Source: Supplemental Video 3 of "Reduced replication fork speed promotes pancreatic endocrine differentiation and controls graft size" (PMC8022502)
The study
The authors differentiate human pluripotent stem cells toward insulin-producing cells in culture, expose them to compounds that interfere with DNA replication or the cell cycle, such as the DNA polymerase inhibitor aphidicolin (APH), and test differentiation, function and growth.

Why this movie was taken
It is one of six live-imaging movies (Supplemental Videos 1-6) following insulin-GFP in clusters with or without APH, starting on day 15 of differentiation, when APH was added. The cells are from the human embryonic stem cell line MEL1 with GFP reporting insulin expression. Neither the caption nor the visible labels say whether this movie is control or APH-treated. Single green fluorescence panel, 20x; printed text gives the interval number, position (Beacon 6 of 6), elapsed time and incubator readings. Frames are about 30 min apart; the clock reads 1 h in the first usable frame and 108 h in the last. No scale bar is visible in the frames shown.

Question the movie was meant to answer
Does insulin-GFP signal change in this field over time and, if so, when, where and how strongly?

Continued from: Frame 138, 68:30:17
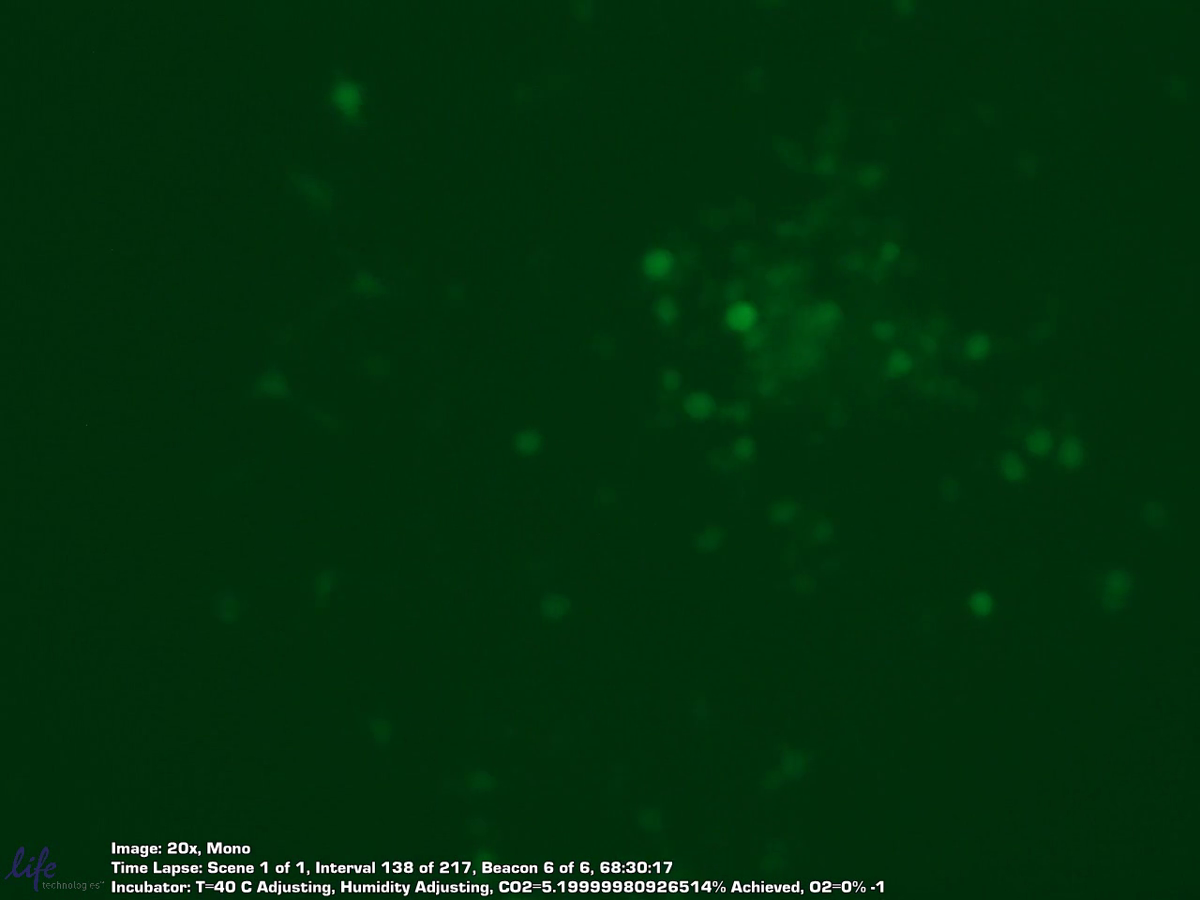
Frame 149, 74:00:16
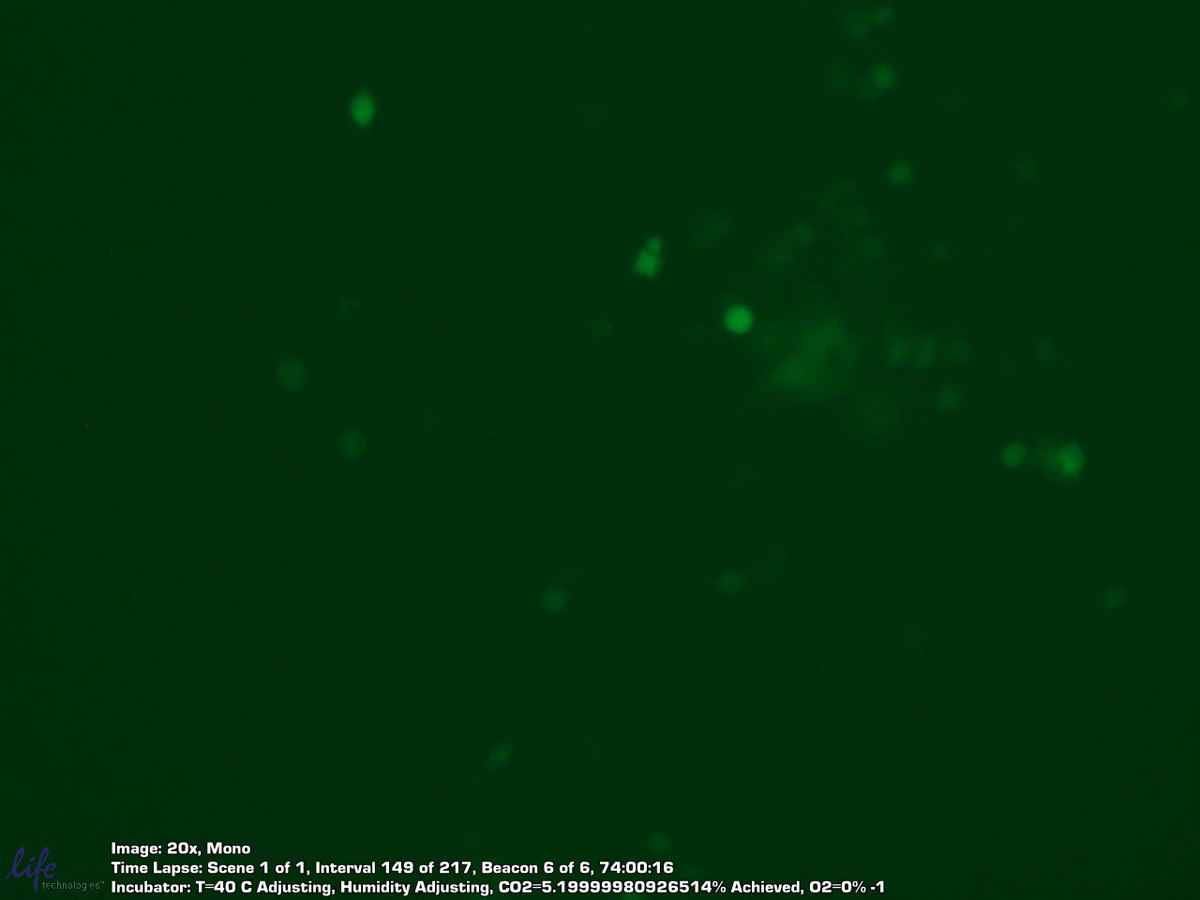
Insulin-GFP-positive cells are being lost from view, and many are probably dying. Between about 69.5 and 74 h the right-hand cluster loses about 40% of its signal: cells around it fade or disappear, and its centre blurs into a dim patch. An isolated round cell below the cluster, still bright at 71 h, is gone at 71.5 h without moving away or leaving a dimmer trace. GFP is too stable for insulin shut-off to explain this; membrane rupture releasing GFP fits best, with detachment or movement out of focus as alternatives.

The disc beside the cluster and the upper left cell stay bright and sharp, so field-wide defocus is unlikely. At the cluster's upper left, a cell, if matched correctly, draws out into a tailed shape by 73 h, recoils to a compact body at 73.5 h and is lobed at 74 h, while its total GFP stays the same from 73.5 h. The lobes could be apoptotic blebs, but a live cell with unstable contractility or a tight cell group could look similar.

The losses follow the rounding by a few hours, so the rounding may have been an early sign of stress. Replication stress can kill cells, but nothing here identifies aphidicolin.

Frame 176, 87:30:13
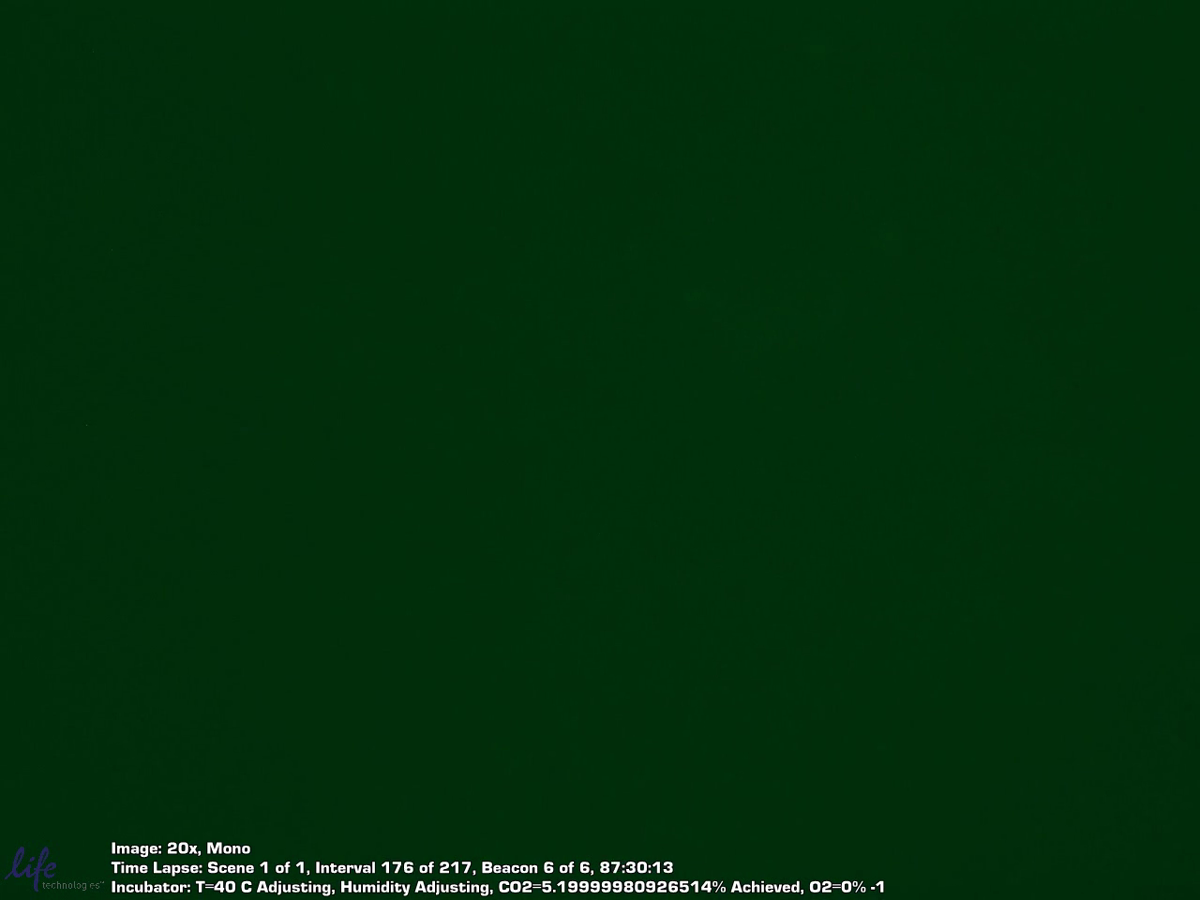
The insulin-GFP-positive cells are lost one after another until hardly a trace remains, most likely because they die and release their reporter. The lobed cell beside the right-hand cluster draws itself back into a smooth disc by 75.5 h and is gone at 76 h; the upper left cell vanishes between 80 and 80.5 h, the disc beside the cluster between 82 and 82.5 h, and the last, at lower right, between 84.5 and 85 h. The cluster fades to a ring-like patch, then to specks. Staggered loss argues against lamp failure or one focus change. The recoil of the lobed cell shows it had not broken into fragments, which weakens apoptosis as its route.

Two cells swell before they go. The disc widens about 1.4-fold between 78 and 82 h, and the upper left cell as much by 80 h. Each becomes dimmer but flat-topped, with an edge about as sharp as before, so swelling fits better than defocus; the disc keeps about 90% of its GFP until, within 30 min, almost all is lost. This is what osmotic swelling and membrane rupture should look like. In dying macrophages, permeabilised cells likewise swell and rapidly lose GFP (PMC5682879). The last cell goes without swelling.

Aphidicolin toxicity, culture decline, light or heat (the incubator reads 40 °C, not necessarily the dish temperature) could each be the cause.

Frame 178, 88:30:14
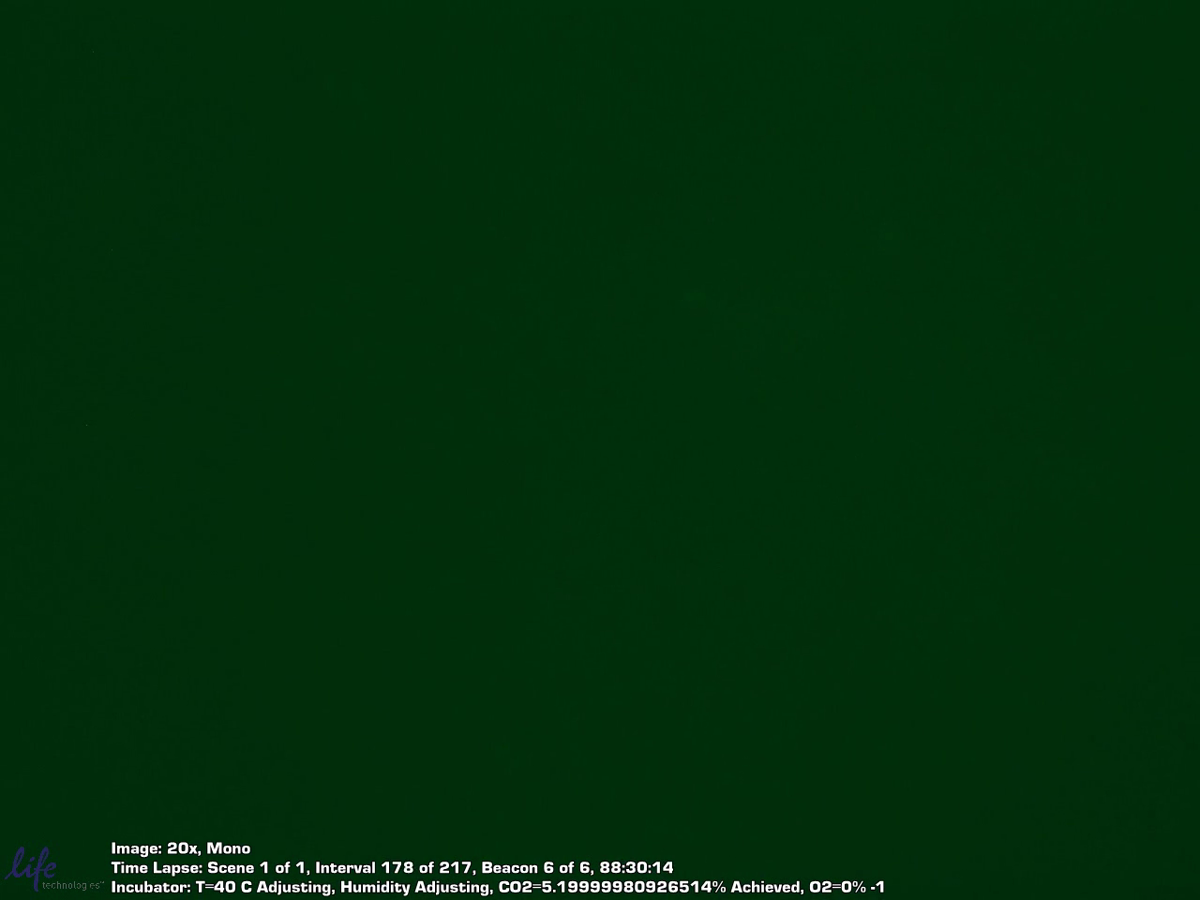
No insulin-GFP-positive cell reappears in this hour. The tissue stays at background through 88.5 h. At most, two or three barely detectable, stationary specks linger near where the right-hand cluster and its disc lay, along with a haze too weak to be read as fading. They look like residue of lost cells, such as debris or ghosts holding a little GFP, rather than cells switching on.

The continued absence fits permanent loss better than a brief excursion out of focus, though a lasting focus change or detachment would look the same, and one hour adds little weight. If progenitors survive unseen, none has yet built up enough GFP to replace the lost cells. That would take many hours, so this silence does not show that differentiation has stopped. It also cannot separate aphidicolin toxicity from general culture failure.

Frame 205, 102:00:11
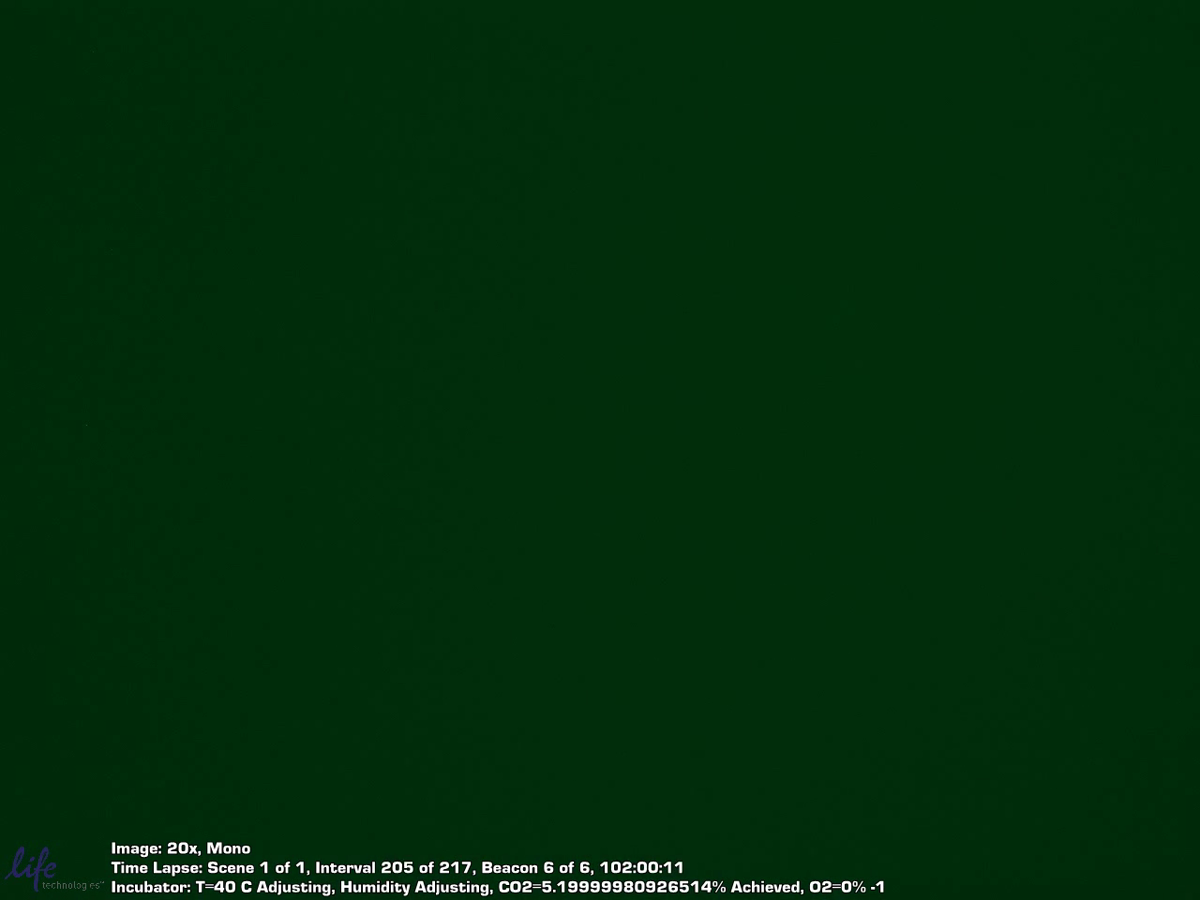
The tissue shows no new insulin-GFP-positive cell and no recovery of the lost ones. The last specks disappear by about 90 h, and at 102 h the whole field is at background, with no cell outline where the right-hand cluster or left groups lay. From about 98.5 h, when the whole background dims slightly, a trace of patchy haze shows over the old right-hand cluster, but it never takes the form of cells.

About 17 h have now passed since the last positive cell vanished. Early in the movie new weak sources emerged within 10-16 h, but those cells had probably entered the endocrine program before filming, so they are a poor clock for progenitors starting later. The long silence fits lasting loss of the insulin-expressing cells and offers no sign of replacement. It says less about whether unlabelled progenitors survive, and a lasting loss of focus would also hide weak cells.

The absence cannot distinguish aphidicolin toxicity from general culture failure.

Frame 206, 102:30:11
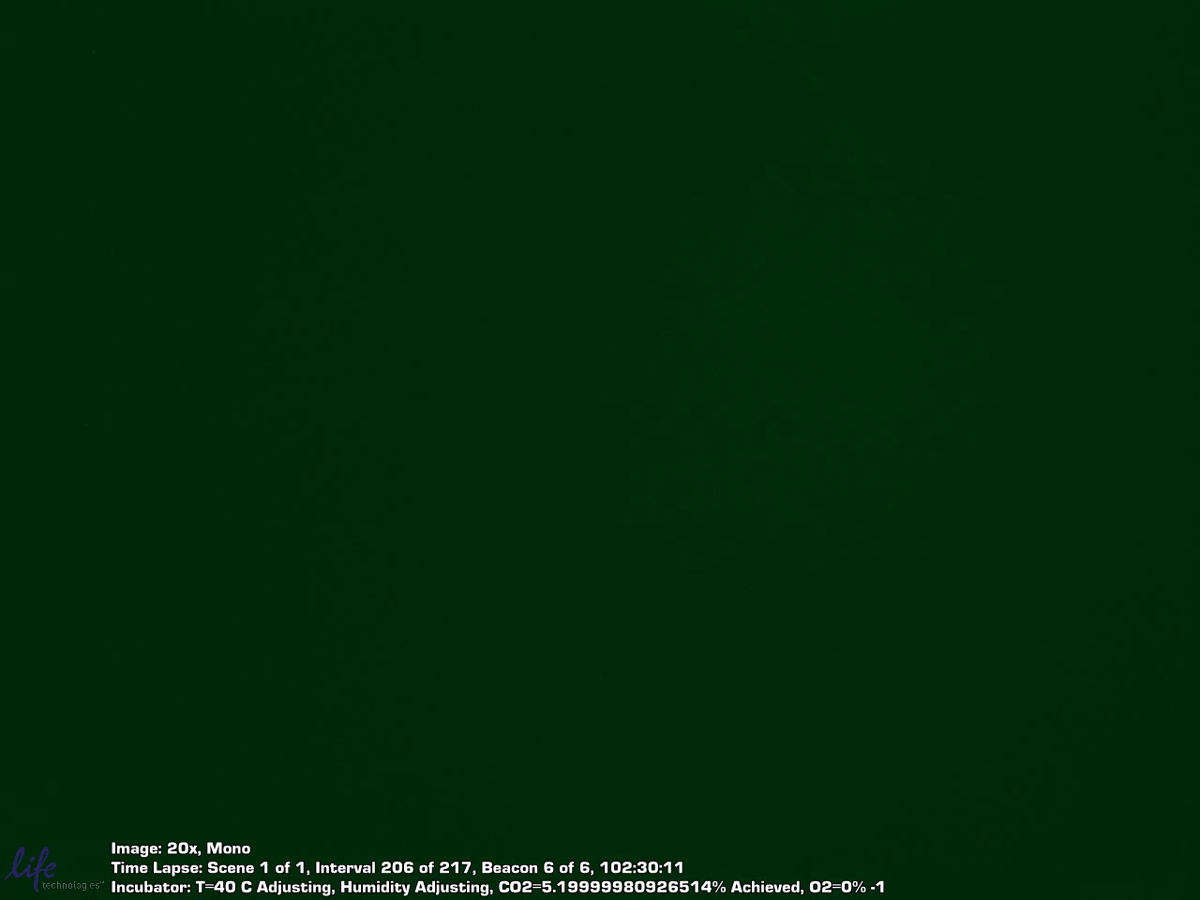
The tissue still shows no insulin-GFP-positive cell at 102.5 h, and nothing has visibly recovered in this half hour. The whole background dims slightly, which is no larger than earlier flicker and does not report transcription. With that dimming a very faint, broad haze becomes visible right of centre, where the right-hand cluster lay, but it has no cell outlines. A weaker trace was present there before 102 h, again when the background was low, so the haze was more likely unmasked than newly formed. It could be autofluorescent debris, tissue far out of focus, or uneven background.

Nothing in this interval says whether unlabelled progenitors survive or whether aphidicolin is present.

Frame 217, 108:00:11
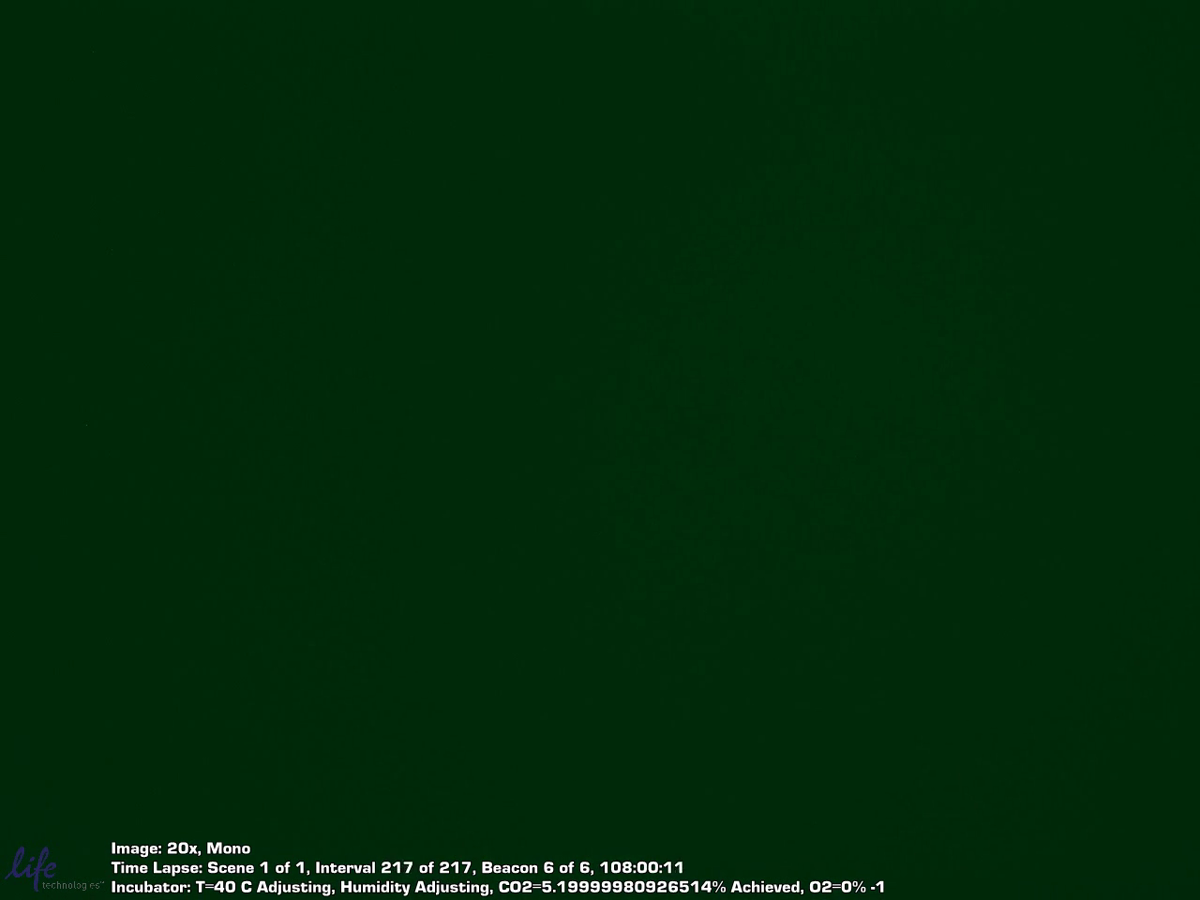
The tissue ends the movie with no detectable insulin-GFP-positive cell: none appears or recovers between 102.5 and 108 h, about 23 h after the last was seen. The faint haze right of centre recurs throughout and looks slightly broader at 108 h, but never resolves into cells. Its recurrence makes noise in a single frame unlikely. GFP released by ruptured cells should disperse into the medium, so any real source is more likely debris, autofluorescent tissue or cells far out of focus; uneven background could look the same, and the broadening is too small to read as new transcription.

Over the whole movie, a scattered minority of cells very probably built up insulin-GFP, most clearly in the right-hand cluster from about 36 to 60 h, with the total near its highest from about 63 to 69 h. They moved throughout, rounded up and vanished one by one by 85 h, some after swelling. Death remains by far the likeliest cause. All five companion movies of the same session also rise, round up and then lose nearly all their signal, so the loss is not peculiar to this field and need not reflect aphidicolin. Neither the transient expression nor the loss identifies the treatment.

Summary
In MEL1 cells, GFP reports insulin-gene activity after a delay for protein production and maturation. Endocrine progenitors typically pass through NEUROG3 expression, leave the cell cycle and then activate hormone genes, so cells can reach insulin expression at different times.

At 1 h only two foci were visible, at the edge of detection; one then migrated steadily across the field. More weak sources appeared by 10.5–24.5 h, although sharper focus at 27–27.5 h exposed some signal already present. The right-hand cluster very probably accumulated reporter from about 36 to 60 h, more than tripling between 41 and 54 h, while other groups stayed weaker. Positive cells changed shape, migrated and exchanged neighbours, then many rounded up at about 65–67 h, when total signal was near its peak.

From 69.5 h, cells faded or disappeared one after another, the last discrete cell by 85 h. Two swelled about 1.4-fold in diameter first, and bright cells lost almost all their GFP within 30 min. GFP stability makes insulin shut-off an unlikely cause; death with membrane rupture is by far the likeliest, with detachment possible for some cells. No positive cell returned by 108 h.

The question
Yes, insulin-GFP signal changes in this field. Cells go from two barely detectable foci at 1 h to faint scattered foci at 24.5 h and a mosaic population at 59.5 h, strongest in the right-hand cluster with smaller groups to the left. Total signal peaks at about 63–69 h, halves by about 75 h, is down to a tenth by about 81 h and is gone after 85 h.

The movie answers when and where clearly, but how strongly only partly: focus, depth and cell rounding alter brightness, and unlabelled cells cannot be counted. Compared with the five companion movies from the same session, this field is the weakest, with a peak about a third of the next weakest, although the amount of tissue in view differs. All six rise and then lose their signal, so the late loss does not reveal the treatment. It cannot show whether aphidicolin changed expression, because the condition is not stated.

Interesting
1. Many positive cells rounded up at 65–67 h, before the losses began. Cells in the companion fields also became rounder between about 61 and 69 h, after the background of all six stepped up at 61–63.5 h. A shared disturbance of medium, temperature or light is therefore a better guess than a treatment effect. The order is clear; the causal link is moderately likely. Image caspase-3/7 activity, a membrane-permeability dye and brightfield together, log the dish temperature, include unilluminated wells, and test whether ROCK inhibition prevents rounding or loss.

2. Signal halved by about 75–77 h in Videos 1–3 (positions 4–6) but only by 83–86 h in Videos 4–6 (positions 1–3). The difference is clear in the movies; its cause is not. The two sets may be the two conditions or simply two places in the plate. Unblinding the positions and counting dead cells per condition would decide.

3. Positive cells became spindle-shaped and moved individually, with contacts that were mostly brief; one weak source travelled about ten cell diameters in 27 h. Insulin-expressing cells may remain motile before stable islet-like aggregation, or may be losing cluster cohesion. Motility is fairly certain; its meaning is not. Track cells with a nuclear marker, stain E-cadherin and vimentin, and perturb adhesion.

4. Two round cells widened about 1.4-fold, with edges still sharp, and then vanished within half an hour, suggesting swelling before lysis. The brighter kept about 90% of its GFP until it vanished. A body that had looked lobed rounded up again before vanishing, which fits lysis better than apoptotic fragmentation. Confidence is moderate to high for lysis in these cells, low for its mechanism. Z-stacks with a membrane-permeability dye, with and without caspase or necroptosis inhibitors, would test this.

